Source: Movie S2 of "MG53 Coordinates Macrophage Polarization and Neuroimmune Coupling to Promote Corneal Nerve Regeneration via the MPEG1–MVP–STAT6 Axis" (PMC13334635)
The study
The authors study how MG53, an E3 ubiquitin ligase also found outside cells, acts on macrophages and on corneal nerve repair after alkali injury in mice. A binding screen of human membrane proteins gave MPEG1, a macrophage membrane protein, as one candidate partner for MG53.

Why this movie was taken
It belongs to a pair comparing immortalised bone marrow-derived macrophages (iBMDMs) that are wild type (Movie S1) or lack Mpeg1 (Movie S2). Cells were incubated with recombinant human MG53 labelled with Alexa 647 (shown in red); no separate cell marker is described. The file is captioned as Movie S2, so Mpeg1-/-, but it is numbered s001, so the genotype is not certain and it could be the wild-type film. Single panel, live confocal imaging at 37 °C and 5% CO2, one frame every 10 min, 60 frames, with a printed clock from 0 to 590 min. No scale bar is seen in the supplied frames.

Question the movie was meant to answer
Does the distribution of labelled MG53 relative to the cells change over about 10 h, and if so, where, when and in how many cells?

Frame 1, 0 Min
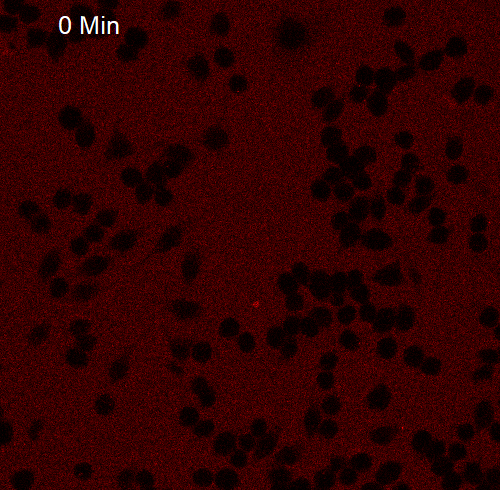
These are immortalised bone marrow-derived macrophages bathed in Alexa 647-labelled recombinant MG53, a protein known mainly for membrane repair that also occurs outside cells. Macrophages constantly sample their surroundings by macropinocytosis, receptor-mediated endocytosis and phagocytosis, generally sending cargo through endosomes to lysosomes. MG53 could therefore bind the surface, enter with or without a receptor, or stay outside. MPEG1 is a candidate partner from a binding screen, but it is known from other work to reside largely in endolysosomal compartments as a pore-forming protein, so losing it could alter surface binding, uptake or later handling. The caption suggests Mpeg1-/- cells, though the file numbering leaves the genotype open.

At 0 min nearly all the MG53 is still in the medium. The cells exclude it and appear as dark silhouettes against a fairly even extracellular signal, which suggests that their membranes are intact to the protein. Most are round, singly or in clusters; a minority are elongated or angular and look less dark, probably because they are flatter and the optical section includes medium around them. No consistent bright rim marks surface binding, although weak binding could be hidden by the bath signal. The rare bright specks, including one in cell-free space, are probably MG53 aggregates; a few touch cells, but they do not establish uptake.

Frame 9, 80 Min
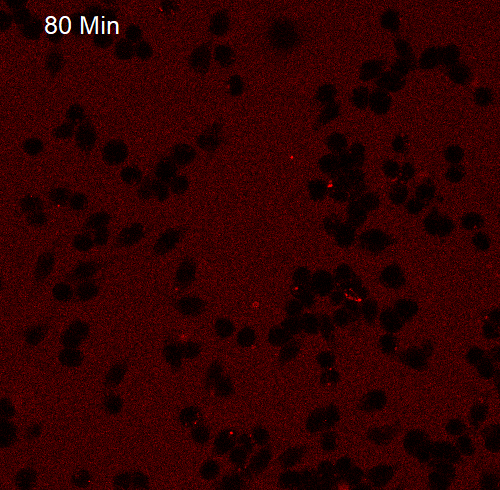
A minority of the macrophages have begun to gather MG53 into puncta, while most still exclude it. The first faint cell-associated spots appear by 10 min. From 30-40 min, brighter ones build up at a few sites, most clearly in one cell group where several spots persist and shift together through 80 min. Some spots sit at cell edges or between neighbours, others seem to lie within the dark cell outlines.

The discrete pattern and its timing fit endocytosis, with MG53 concentrated in endosomes or macropinosomes, but surface-bound aggregates, or their phagocytosis, would look similar in one optical section. Cell interiors otherwise stay dark, so MG53 is not leaking freely into the cytosol. The medium remains evenly labelled, so the cells have not visibly depleted it.

The cells also crawl, regroup and change shape, so they are active. A speck that stays fixed in cell-free space supports the idea that some MG53 aggregates outside cells. If these cells do lack Mpeg1, this early accumulation does not strictly require it.

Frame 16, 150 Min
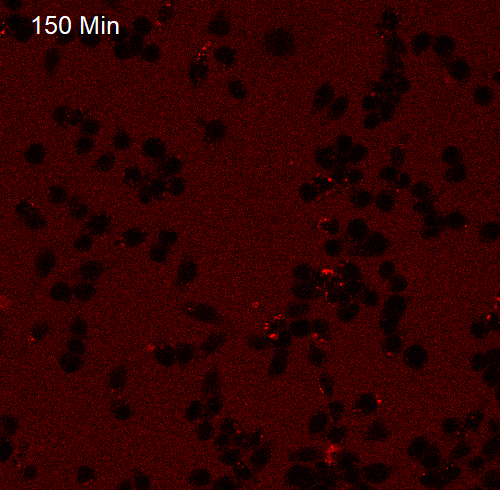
Accumulation of MG53 has spread to more macrophages and become markedly uneven between them. By 150 min roughly one cell in six carries a clear punctum, usually just one or a few; a handful hold dense clusters, and most still have none. The group loaded early keeps its spots and gains more through 140-150 min, while a cell in a neighbouring group goes from sparse signal at 100 min to a packed cluster by 120 min. A jump that quick could be uptake, or a loaded cell moving into the optical section.

In several loaded cells the puncta crowd on one side or form an arc around a dark centre, probably the nucleus, and they stay with the cells as these move. This strengthens the case for endosomes or lysosomes, although adherent aggregates are not excluded. The small bodies fixed in cell-free space have not grown, so general aggregation in the medium does not easily explain the gain. Cell bodies otherwise still exclude MG53, and the bath remains evenly labelled. Differences in endocytic activity may underlie the unevenness.

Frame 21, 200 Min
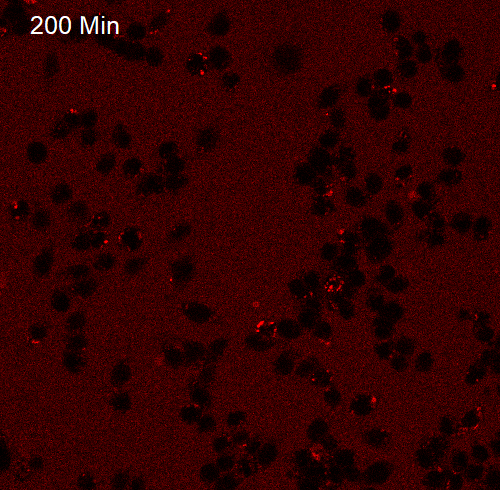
The macrophages continue to collect MG53 slowly and unevenly, and the most heavily loaded ones now show where it sits. In the central cluster, a compact bright patch gives way by 190-200 min to a rosette of many separate puncta spread across roughly one cell's area. A neighbouring loaded cell carries its puncta around a dark centre from 170 min onward. Near the top, an elongated cell with a string of puncta at one end rounds up by about 160-170 min, and the spots then lie around its dark body.

Retention through such shape changes fits many separate endosomes or lysosomes better than a few loosely attached aggregates, though peripheral spots could still be surface-bound. The rosette may reflect vesicle movement or a different slice through the cell, rather than new uptake.

A few cells on the left also become more clearly spotted, but many remain unlabelled in this plane. The cytosol still excludes MG53, and the bath shows no clear depletion.

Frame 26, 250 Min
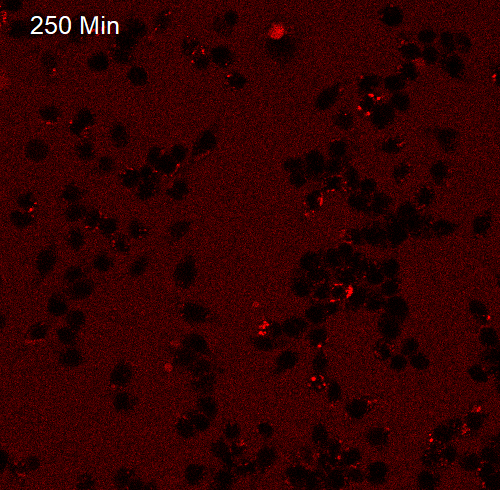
The macrophages keep concentrating MG53 into puncta, and loading is broadening while staying uneven: about a quarter of the cells now carry clear puncta. In the group above the central cluster, scattered spots become brighter by 230-240 min and line the edge of a dark cell at 250 min. Small puncta are also clearer in several cells on the left and at lower right. In the upper-right group, a cell with a few puncta at 200 min shows a bright rosette at 210 min and a ring around a dark centre by 230 min, a gain so quick that a loaded cell may have moved into the optical section. In the central cluster, the rosette collapses into a patch by 210 min, then opens into an arc around a dark centre by 250 min, which looks more like vesicle movement, cell turning or a changing slice than steady uptake.

A different kind of object enters from the top edge at 230 min and drifts toward a large, blurred cell. It is nearly cell-sized and filled with MG53 throughout, so it is probably a dying, permeable cell or a labelled fragment, though a large aggregate is possible. Most other cells still exclude MG53 from their cytosol, and the bath shows no clear depletion.

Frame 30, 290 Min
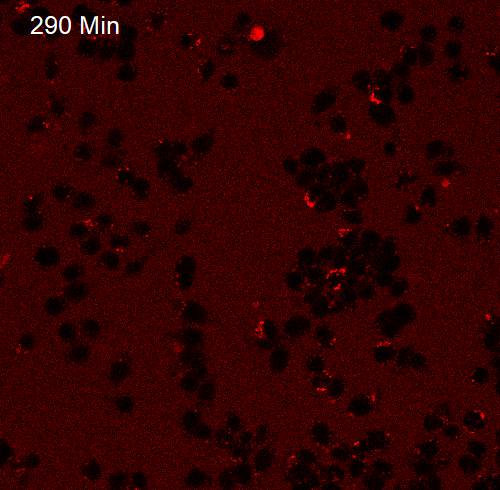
The macrophages continue to collect MG53 while rearranging what they hold: about three cells in ten now carry clear puncta, against about a quarter over the preceding 40 min. In the group above the central cluster, one cell's scattered edge puncta give way by 260 min to a compact patch, which becomes a one-sided crescent by 280-290 min. Higher up, four separate spots reshuffle and draw into a short streak between neighbours. The central cell keeps puncta around its dark centre.

Such one-sided gathering fits endosomes or lysosomes carried along microtubules toward the cell centre, perhaps clustering or fusing there. A surface cap of clustered MG53, or cell turning, could look similar, and this optical section cannot separate them.

The MG53-filled body becomes rounder and brighter, at an almost unchanged size, perhaps by coming into focus. It stays beside the large blurred cell for 40 min, which suggests contact without visible engulfment. A smaller, diffusely labelled body near cells on the right, visible at 240 min, shows again by 280 min, probably debris or an aggregate drifting through the section. Most cells still exclude MG53 from their cytosol.

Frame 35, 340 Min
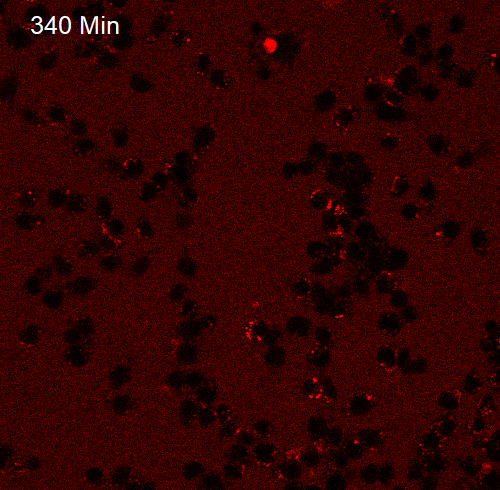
The macrophages are redistributing themselves and the MG53 they carry, with at most a slight broadening of loading. The two central groups join into one chain by 340 min. Between them, a cell shows spots around a dark centre at 310-320 min, and by 340 min several spotted cells meet at this junction. The neighbouring cell's one-sided crescent moves to its other side by 300-310 min, then opens into an arc around a dark centre. This fits vesicles moving or the cell turning, and does not require new uptake.

The bright patch in the lower central group disappears after 300 min, within one 10-min interval. Movement out of the optical section or dispersal is more likely than degradation that quick, so brightness here is a poor measure of retained MG53.

A loaded cell below that group keeps its puncta, which fan along one side by 340 min, perhaps in a thin cell margin or on the surface. The MG53-filled body still sits beside the large blurred cell, without visible engulfment. Most cytosol still excludes MG53.

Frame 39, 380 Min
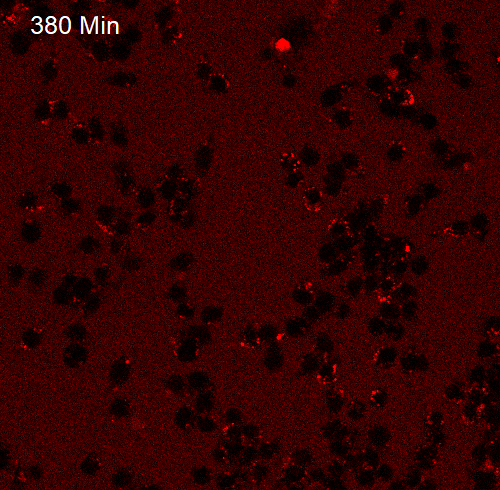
The macrophages take on more MG53 as they regroup: cells with clear puncta rise from about a third over 300-340 min to nearly half by 370-380 min, and the puncta themselves become more numerous. The central chain loosens, and the cell whose arc was described earlier separates by 370-380 min. Its puncta thicken on one side at 370 min, then ring its lower side at 380 min, so this signal belongs to that cell rather than being trapped between neighbours.

A cell near the right edge shows how puncta follow shape: one spot at 340 min resolves into several by 360 min, then strings along a narrow extension by 380 min. Vesicles spreading into a thin process would explain this, but so would surface clusters carried by moving membrane. Many puncta border the dark cell bodies, so location alone still does not prove internalisation.

Beside the departing cell, puncta appear abruptly between 360 and 370 min and form a rosette by 380 min, probably from a loaded cell shifting into the optical section rather than uptake alone. The MG53-filled body remains unengulfed.

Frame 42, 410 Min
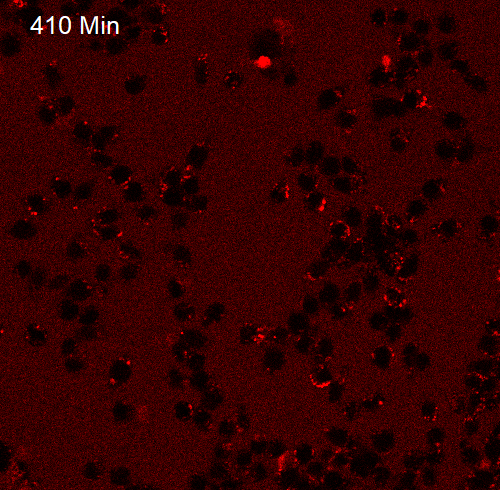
The macrophages mainly repackage the MG53 they hold, and the gathering is reversible. The cell that left the central chain keeps scattered puncta through 400 min, then carries a compact two-lobed patch on one side at 410 min. A loaded cell in the upper-right group does the opposite: its puncta condense into a bright mass at 400 min and separate again by 410 min. Endosomes or lysosomes clustering and dispersing would fit better than permanent fusion, though cell turning or a changed optical slice could contribute. The separated cell's neighbour keeps its signal too, gathered along one side, so both cells retain MG53 while moving apart from other cells.

The MG53-filled body and the large blurred cell shift together, which strengthens the case for adhesion. The body still lies outside that cell's dark outline, so engulfment is not visible. A second, larger and more diffusely labelled body comes to lie against the cell's opposite side by 400-410 min; it may be attached debris, or labelled cytoplasm of the large cell itself. Loading does not clearly broaden in this interval, and most cytosol still excludes MG53.

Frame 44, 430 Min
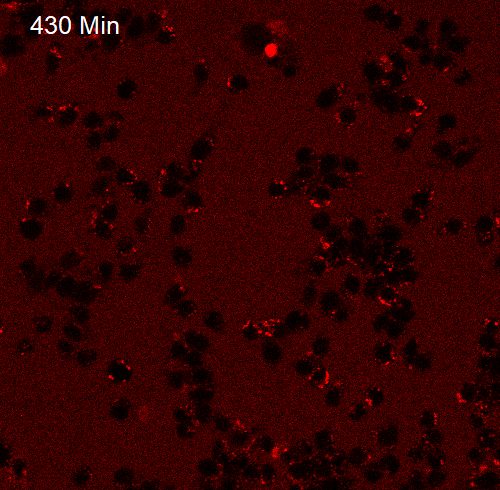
The macrophages are still rearranging the MG53 they hold, within 10 min per step and without clear broadening of loading. In the cell that left the central chain, the two-lobed patch opens into an arc around a dark centre by 420 min, then lies as a crescent along its lower side at 430 min. Its neighbour's one-sided signal scatters across the cell and gathers on one side again. In a lower central cell, an arc shifts from the bottom to one flank. Repeated opening and regrouping fits mobile endosomes or lysosomes, but cell turning or sliding surface clusters could do the same.

Among the crowded cells at the bottom, a roughly cell-sized, diffusely labelled body is full at 420 min and only a small bright remnant at 430 min. A similar body has appeared and vanished close to this place several times since about 280 min, so it is probably one permeable dying cell or piece of debris moving in and out of the optical section rather than being cleared by neighbours. The MG53-filled body near the top is rounder but remains outside the large blurred cell.

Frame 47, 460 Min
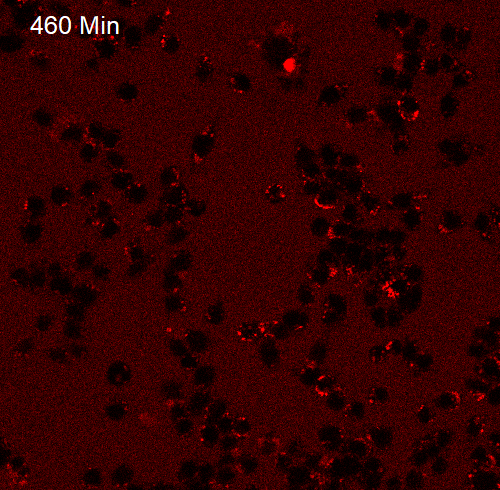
The macrophages continue to relocate MG53 within individual cells, while loading keeps its slow rise to slightly more than half of the cells. The clearest case is the cell in the upper-right group: its edge puncta condense into a bright mass by 440 min, string out into a U by 450 min, then ring a dark centre at 460 min. The neighbour of the cell that left the central chain likewise goes from a one-sided clump to a ring. Separate puncta reappearing after condensation support reversible clustering of endosomes or lysosomes, though cell turning contributes an alternative.

The cell that left the chain, now back at the edge of the middle group, shifts its crescent from its base to one flank and returns it as a thin, nearly continuous crescent below by 460 min. That could be tightly packed vesicles at the margin or MG53 on the surface. A lone cell at lower left loses its bright puncta between 450 and 460 min, more likely through rotation or a focal shift than degradation.

The MG53-filled body travels with the large blurred cell and now overlaps its margin; this strengthens attachment, but engulfment remains unproven.

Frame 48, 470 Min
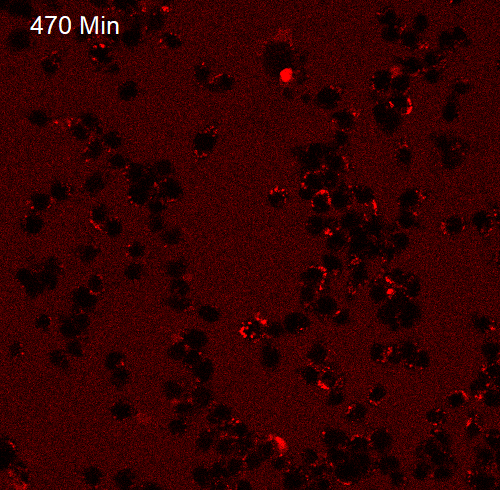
The macrophages again reposition MG53 they already hold, with no clear rise in the number loaded. In the upper-right group, the cell that had a beaded ring now carries most of its signal as a bright crescent on one flank, with a small patch opposite. In the middle group, the thin crescent under one cell is replaced by an arc over its top with puncta down both sides, probably in the same cell. Vesicles moving around the nucleus could do this within 10 min, but so could the whole cell turning, and a smooth crescent could still be surface MG53. In the cluster below, a spread-out patch shrinks to a compact spot, again without showing fusion or loss.

The MG53-filled body now lies at the large blurred cell's lower edge instead of overlapping it, which fits continued adhesion and weakens the case for engulfment. Among the bottom cells, a faint, spotted area becomes a bright, filled body, probably a permeable cell or debris entering the optical section.

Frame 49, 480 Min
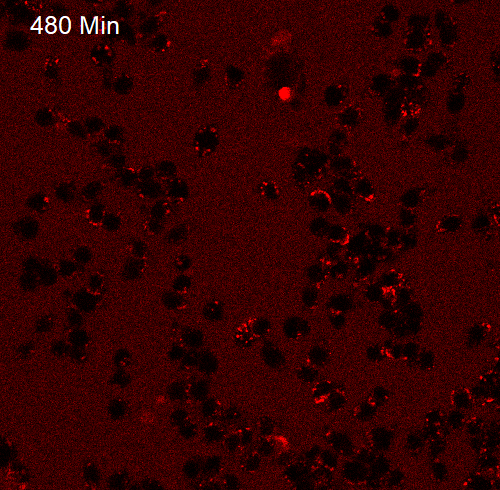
The macrophages still hold their MG53 in discrete structures, and this interval shows that a crescent need not be a fused compartment. In the upper-right group, the bright crescent and small patch are replaced by a rosette of separate puncta, probably in the same cell. Vesicles dispersing would explain this, but so would the cell turning so that the section grazes a puncta-rich margin face-on. In the middle group, the beaded arc loses its side puncta and becomes a smooth crescent over the top of one cell. Little dark cytoplasm is visible outside it, so this MG53 lies at or just beneath the cell edge, keeping surface binding plausible. In the cell cluster below, a compact spot gives way to a crescent under one cell, though tracking is less certain there.

The MG53-filled body and the large blurred cell again move together, supporting adhesion without engulfment. Loading does not clearly broaden, and most cytosol still excludes MG53.

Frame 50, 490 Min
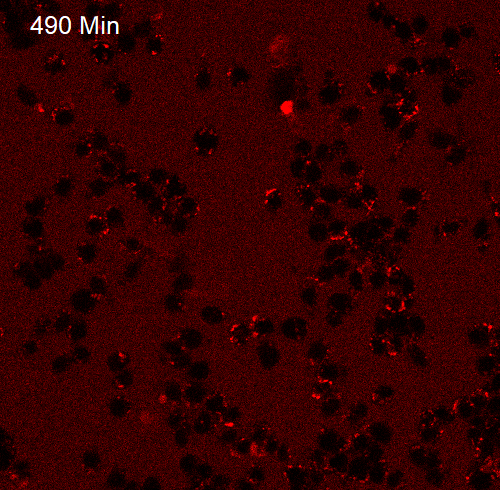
The macrophages keep their MG53 but present it differently, and two sites suggest how it is arranged. In the upper-right group, the rosette becomes a broken ring around a dark centre, and a densely loaded site left of the lower central cells changes from a patch of many puncta to rings around two dark bodies. A shell of puncta around the nucleus or just under the cell surface would look like a rosette when the section grazes it and a ring when it cuts deeper, so turning or a focal shift may explain this as well as vesicle transport.

In the middle group, the smooth crescent is gone as the cells regroup, and only scattered puncta lie nearby; tracking is too uncertain to call this dispersal or loss. A lone cell to its left does the reverse, gathering spots into a one-sided crescent.

The MG53-filled body becomes more angular but still moves with the large blurred cell, again without visible engulfment. The diffusely labelled body on that cell's other side is left behind as a gap opens, so its attachment is looser. Loading does not clearly broaden.

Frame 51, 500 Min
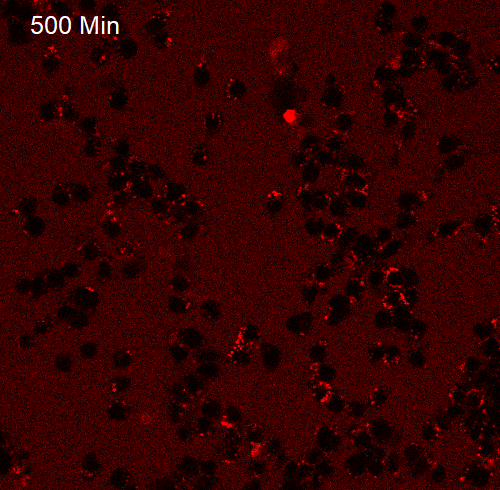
The macrophages keep their MG53 but shift it toward one pole in several cells, with no clear broadening of loading. In the lone cell beside the middle group, the crescent breaks into a few clumps capping one end, just outside the dark body. Two cells near the upper left carry similar caps. Moving leukocytes often gather lysosomes near the centrosome and sweep cross-linked surface proteins to the rear, so either could build such a cap. The clumps may lie in thin cytoplasm whose edge this section cannot show, or on the surface.

In the upper-right group, the broken ring collapses into a small cluster with scattered spots, again reversible in appearance. In the lower centre, two loaded cells draw together and many puncta now lie between their dark bodies; this could be signal facing a shared contact, but exchange between the cells is not shown.

The MG53-filled body still travels with the large blurred cell, without visible engulfment.

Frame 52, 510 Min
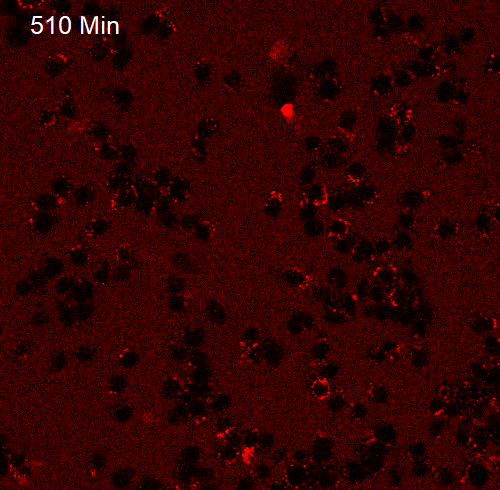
The macrophages keep the MG53 they have gathered as they change shape, with no clear broadening of loading. Toward the right edge, an elongated cell with puncta strung along a thin process rounds up, and the spots now sit close against both flanks of its dark body. The cell probably retracts the process and draws the attached or enclosed MG53 back with it; either vesicles or surface clusters would follow this way.

In the upper-right group, the small cluster reopens into an arch around a dark centre, and a loaded cell in the lower centre changes from a patch to a beaded ring. By contrast, a cell at the lower edge of the middle group holds a similar one-sided arc while moving slightly, so not every pattern is remade within 10 min.

The signal between the two apposed lower-central cells shrinks, which argues against a stable accumulation at their contact, though a focal shift could contribute. The MG53-filled body remains beside the large blurred cell, unengulfed.

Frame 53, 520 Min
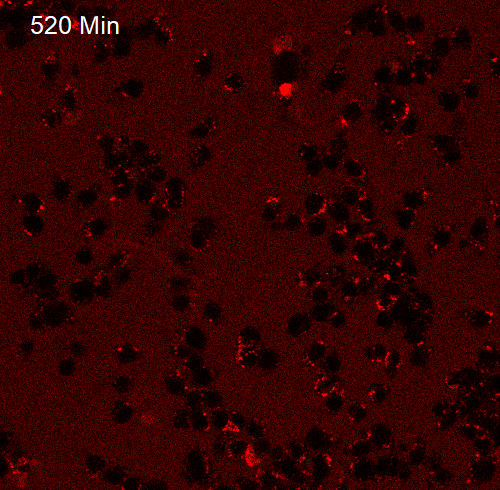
The macrophages keep most of their MG53 close to the cell body while regrouping, and loading does not clearly broaden. In the upper-right group, the arch of many puncta gives way to a sparser broken ring, brightest on one flank of a dark centre. This probably reflects turning or a different slice through a shell of puncta. In the middle group, one cell holds its lower-flank crescent as its neighbours rearrange, so that arrangement can outlast a 10-min step. The lower-central beaded ring loosens into scattered puncta, while the signal at the two apposed cells now strings along their outer side. That further weakens a stable accumulation at their contact and fits mobile vesicles or surface clusters.

The large blurred cell becomes darker and more compact, probably by entering the optical section more fully, and closes the gap to the diffusely labelled body on its far side, which it had also touched from about 400 to 480 min. The bright MG53-filled body follows at its trailing edge, as though towed, which strengthens the case for adhesion. It still lies outside the dark outline, so engulfment is not visible.

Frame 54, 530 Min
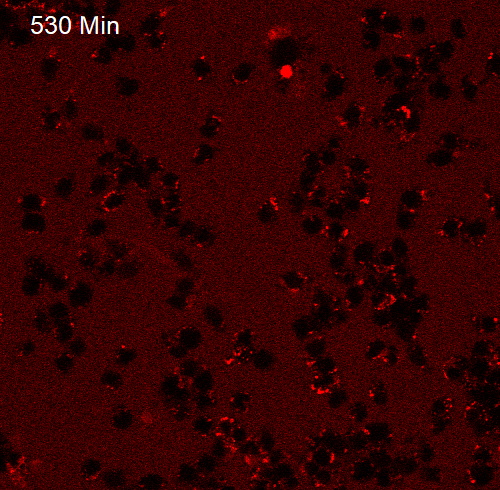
The macrophages keep rearranging MG53 they already hold, but two cells show that a polarised pattern can persist. The lone cell left of the middle group keeps its cap of clumps, which only swings from the top toward one flank. In a nearby pair, the spots at one outer flank and at the contact stay put. Such stability fits MG53 held at a lasting pole, whether as lysosomes near the centrosome or as a surface cap.

In the upper-right group, the broken ring becomes a short, bright hook between dark bodies, by clustering or a changed slice. The middle group packs into a looser ring of cells, so its crescent can no longer be assigned to one cell.

The large dark cell moves upward with the bright MG53-filled body still trailing, now rounder. The diffuse body ahead also shifts, so it is probably attached or pushed; neither is visibly engulfed. The filled body among the bottom cells fades to a faint remnant within 10 min, probably leaving the section. Loading does not clearly broaden.

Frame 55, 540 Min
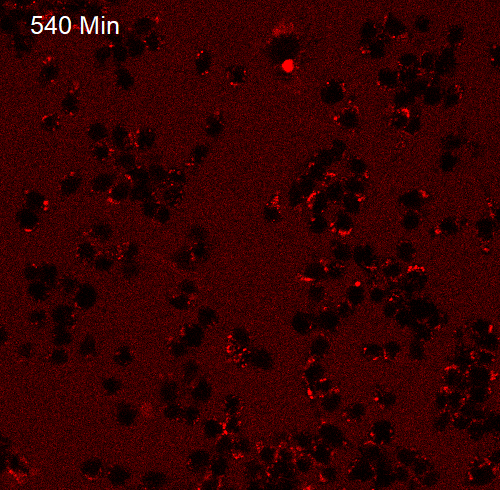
The macrophages hold their MG53 mostly at cell margins, often as caps on one side, while loading does not clearly broaden. In the crowded group right of centre, an inner patch is gone and a beaded cap lies over the top of one cell; the cells have shifted too much to say it is the same MG53. A cell below the middle group now has a crescent along its lower edge. These caps still fit either vesicles in thin cytoplasm or surface clusters.

The lone cell keeps its cap, now drawn out beyond its dark body, which fits MG53 at a lasting pole, perhaps a trailing rear. The upper-right hook becomes an arc over one dark body as neighbours move apart, so it probably belongs to that cell.

The bright MG53-filled body now presses into the large cell's lower margin, with a dark area beneath it. Partial wrapping is possible, but it overlapped this margin earlier and came away, so engulfment remains unproven.

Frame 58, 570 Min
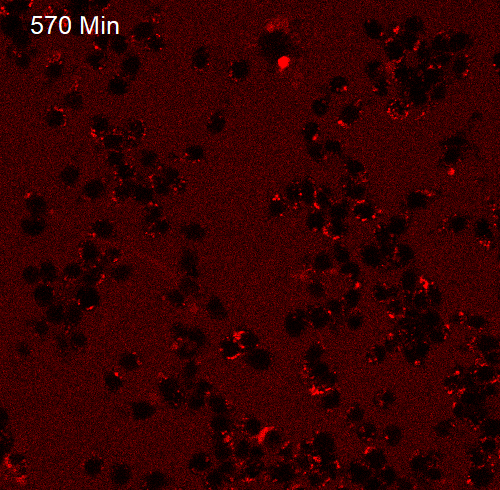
The macrophages keep MG53 at lasting positions in several cells, even as they regroup, and loading does not clearly broaden. In the crowded group right of centre, the beaded cap draws into a compact clump by 550 min and stays clumped through 570 min while its neighbours shift. The cell below the middle group keeps its lower crescent throughout, and the lower central cells keep theirs at their base. Random turning should scramble such patterns, so these cells probably hold a stable pole, built either of lysosomes near the centrosome or of surface MG53 gathered at one end. The lone cell carries its cap with it as it joins the middle group.

The upper-right cells are less stable: the arc is replaced by a clump, then by a rosette of puncta, although crowding makes the tracking uncertain.

The MG53-filled body stays at the large cell's lower edge, and the dark area beneath it is gone, which weakens the case for partial wrapping. Among the bottom cells, a bright body becomes filled by 560 min, then lies as a wedge between cells, probably a squeezed permeable cell or debris.

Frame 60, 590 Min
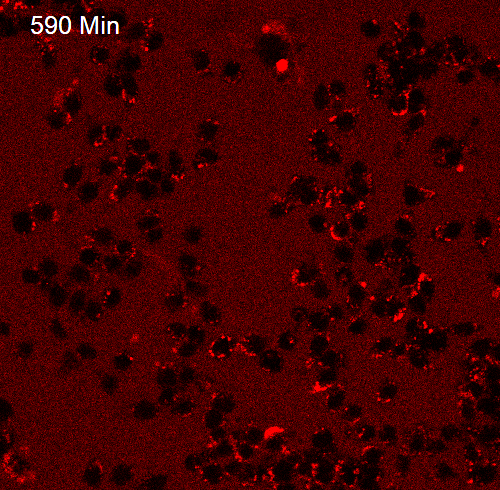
The macrophages end the movie still holding MG53 as puncta and caps beside dark, unlabelled cell bodies, with no clear broadening of loading in the last 20 min. The bath and the dark bodies both brighten by about a quarter in the last frame, so that jump is optical. The cell below the middle group and the lower central cells keep their lower crescents, supporting lasting poles. In the upper-right group, the rosette becomes a smooth crescent under one dark body. Left of the crowded group, an elongated cell with MG53 at both ends at 580 min rounds up by 590 min with a beaded crescent on one flank, as if its signal were drawn in with the cell.

Over ten hours, MG53 thus goes from almost wholly excluded to concentrated on or in about six cells in ten, unevenly. The gain is slow and long-lasting: at four hours about a quarter of the cells were marked and only about a quarter of the final punctate signal was present. The bath stays labelled. Endocytosis followed by vesicle movement is probable, but surface clustering remains possible. The MG53-filled body is never visibly engulfed. If these cells lack Mpeg1, accumulation does not require it, though it could still be slowed.

